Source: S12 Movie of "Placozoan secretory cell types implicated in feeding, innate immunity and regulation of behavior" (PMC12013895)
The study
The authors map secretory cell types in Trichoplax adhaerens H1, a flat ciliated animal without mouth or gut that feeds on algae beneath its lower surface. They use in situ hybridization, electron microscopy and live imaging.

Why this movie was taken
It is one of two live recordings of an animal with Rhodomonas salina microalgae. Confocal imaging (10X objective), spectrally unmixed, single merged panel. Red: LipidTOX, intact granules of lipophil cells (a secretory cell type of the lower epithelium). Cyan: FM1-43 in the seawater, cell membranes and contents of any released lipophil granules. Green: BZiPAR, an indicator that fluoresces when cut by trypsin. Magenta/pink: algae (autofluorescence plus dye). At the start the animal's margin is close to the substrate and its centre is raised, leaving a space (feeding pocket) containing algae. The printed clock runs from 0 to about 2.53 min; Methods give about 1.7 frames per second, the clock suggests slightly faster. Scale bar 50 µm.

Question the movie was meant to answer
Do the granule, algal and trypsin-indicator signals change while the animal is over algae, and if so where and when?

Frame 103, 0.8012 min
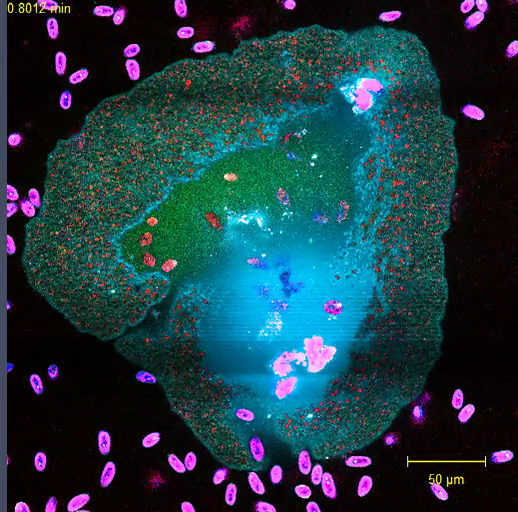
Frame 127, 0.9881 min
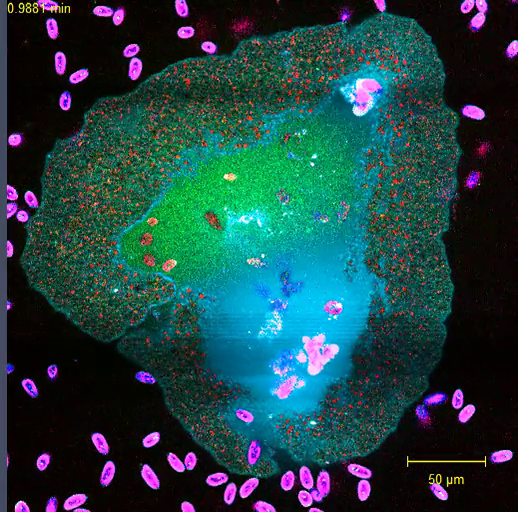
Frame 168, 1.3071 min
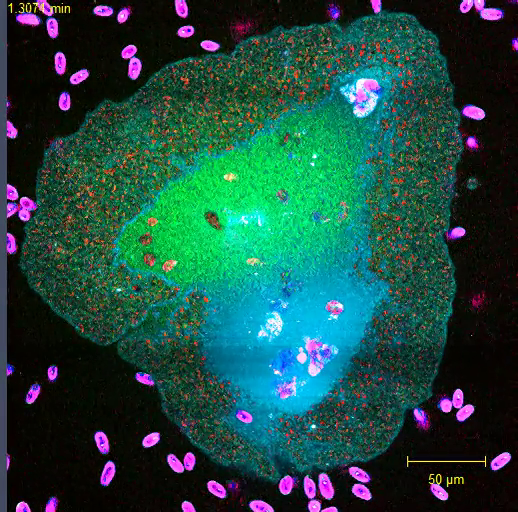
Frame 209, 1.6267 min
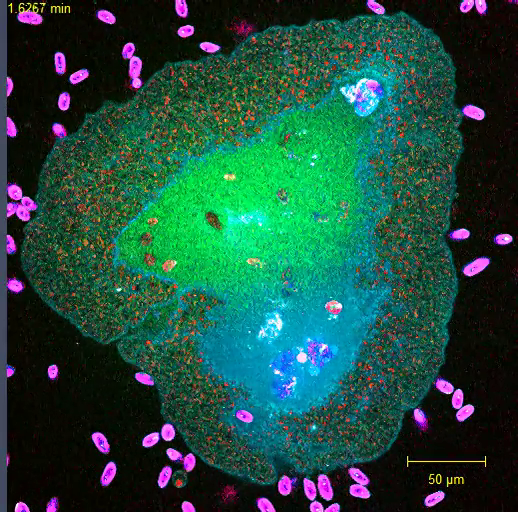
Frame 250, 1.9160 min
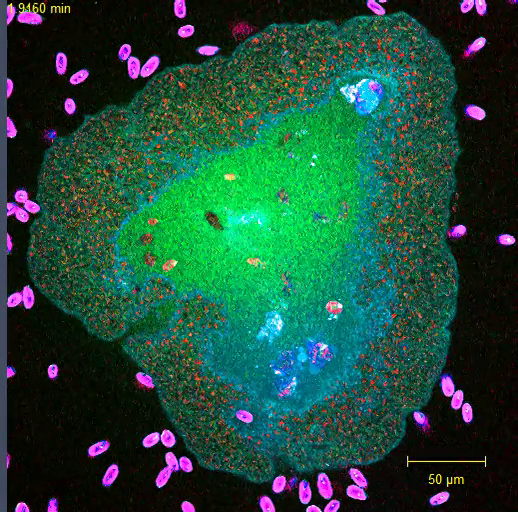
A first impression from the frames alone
Two digestive zones stay separate for about a minute inside one open pocket. The frames show a BZiPAR-rich zone and a leaked algal cloud side by side, with a graded but nearly stationary border from about frame 112 to frame 204. They blend clearly only after about frame 223. The cleaved indicator is small, so free diffusion should cross tens of micrometres in seconds, and no wall is visible. Inference: the pocket fluid may be viscous or gel-like (mucus or secreted material), continued local production and loss may hold the gradients, or activity may be inhibited within the cloud. This would make the pocket a spatially organised digestive chamber. Optical masking or unmixing errors where leaked pigment is bright are serious alternatives.

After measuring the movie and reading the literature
Two-zone feeding pocket: real spread, doubtful sharp border
Under one feeding placozoan the trypsin-indicator glow seems to stay out of the cloud of burst algae, but its border creeps outward, and the near-total blank inside the cloud is more likely a colour-separation fault than a true gap, though this could not be tested directly.

Trichoplax feeds by sealing its rim to the glass, bursting algae and digesting them beneath. In S12 the trypsin indicator lights the left arm and upper pocket while the lower pocket holds a bright cloud from burst algae. The first reader saw two zones with an almost still border for about a minute, and suggested gel-like fluid among other causes, imaging error included.

What cannot be tested comes first: whether the cloud hides the indicator needs lysate mixed with the cleaved dye under the same unmixing, or the raw spectra. Neither is available. This is one animal and one event, with one sister movie.

The two zones are seen. The border is not still: it moves outward on 4 of 4 lines between frames 112 and 204, by 17 to 44 um. The slowest, on the west, moves only 7 um over frames 150-204, so the first impression is fair there.

Inside the cloud the indicator sits at a quiet floor. The paper's own indicator-only panels show the cloud as uniform zero, without the speckle seen over upper-left tissue. The published Fig 8G trace dips as algae burst. The FM1-43 reference came from epithelium, not lysate, and unmixing depends on matched references. In S12, brighter cloud goes with later indicator in 6 of 6 distance bands at two colour ratios, but in 5 of 6 at a lower ratio. These fit clipping by over-subtraction; the correlation alone would also fit plain mixing.

Other measurements went against masking as the whole story. In S11 the onset order by cloud brightness is as expected (median frame 125, 176, 248), but the pixel correlation is weak and onset does not follow cloud clearing. The early loss of tissue green there depends on the colour ratio. A single masking constant fails. Distance from the arm matters in its own right, and the west side stays weak after its cyan has fallen. Dimmed tissue beside the cloud in S12 does not follow row brightness, so I no longer count it.

So a real spreading signal from the arm is likely, and unmixing probably exaggerates its absence from the cloud (55%, inference). Nothing here measures viscosity or inhibition. Acidic feeding grooves are known in Trichoplax sp. H2, which keeps local inhibition possible but untested.

The pattern is already printed in S10 Fig without comment. Its time labels disagree with the movie clock by about twofold, so speeds are provisional.

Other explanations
A. Real gradient without unusual fluid: trypsin released earlier near the arm, or loss and thin layer elsewhere, and a spreading front. For: distance effect, outward motion on 4 of 4 lines, low west side at low cyan. Against: a small product should cross tens of um in seconds (established diffusion values); uniform zero in the cloud. About 28% as main cause, and likely a contributor.
B. Viscous or gel-like fluid or mucus. For: PMC4558020 suggests a mucus-like lipophil secretion; the west line is slow. Against: no viscosity measured; in that paper lysate spreads a few hundred um. About 7%.
C. Trypsin inhibited or outcompeted in the cloud. For: grooves acidify to about pH 6 in Trichoplax sp. H2 (PMC12855814). Against: product made nearby should still diffuse in; no pH data here. About 6%.
D. Pocket depth or focus alone. Could explain part of the west and south readings. Untested. About 4%.

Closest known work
Nearest: PMC12013895 (source; opened in passages and figures): same animal and same pattern in S10 Fig; it makes no claim about zones. What is left as new is only the measured border motion and the caution about zero values in the cloud. PMC4558020 (opened, passages): algal phycoerythrin spreads up to a few hundred um, nearly always within the animal's outline; no protease indicator. PMC12855814 (opened, passages): feeding grooves acidify in pulses to about pH 6; no trypsin dye, no zones in passages read. PMC3630006 (opened, passages): unmixing depends on matched reference spectra; plants, not placozoans. PMC6737977 (abstract only): patterned digestive and mucus cells.

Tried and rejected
Uniform green minus a constant times cyan: fails. Detector shadow in S12 rows: tissue dims and recovers, but does not follow row brightness; withdrawn. S11 green onset following cloud clearing: not found. Seawater green rising before the cloud (half-rise 152-176 v 244): a few counts, equal on all sides, stray light not excluded; not used. Scripts failed partly in checks and were redone in 15 and 16. The last frame drops in both colours and was not used. Unmixed channels were not available, so every green value assumes a display colour table.

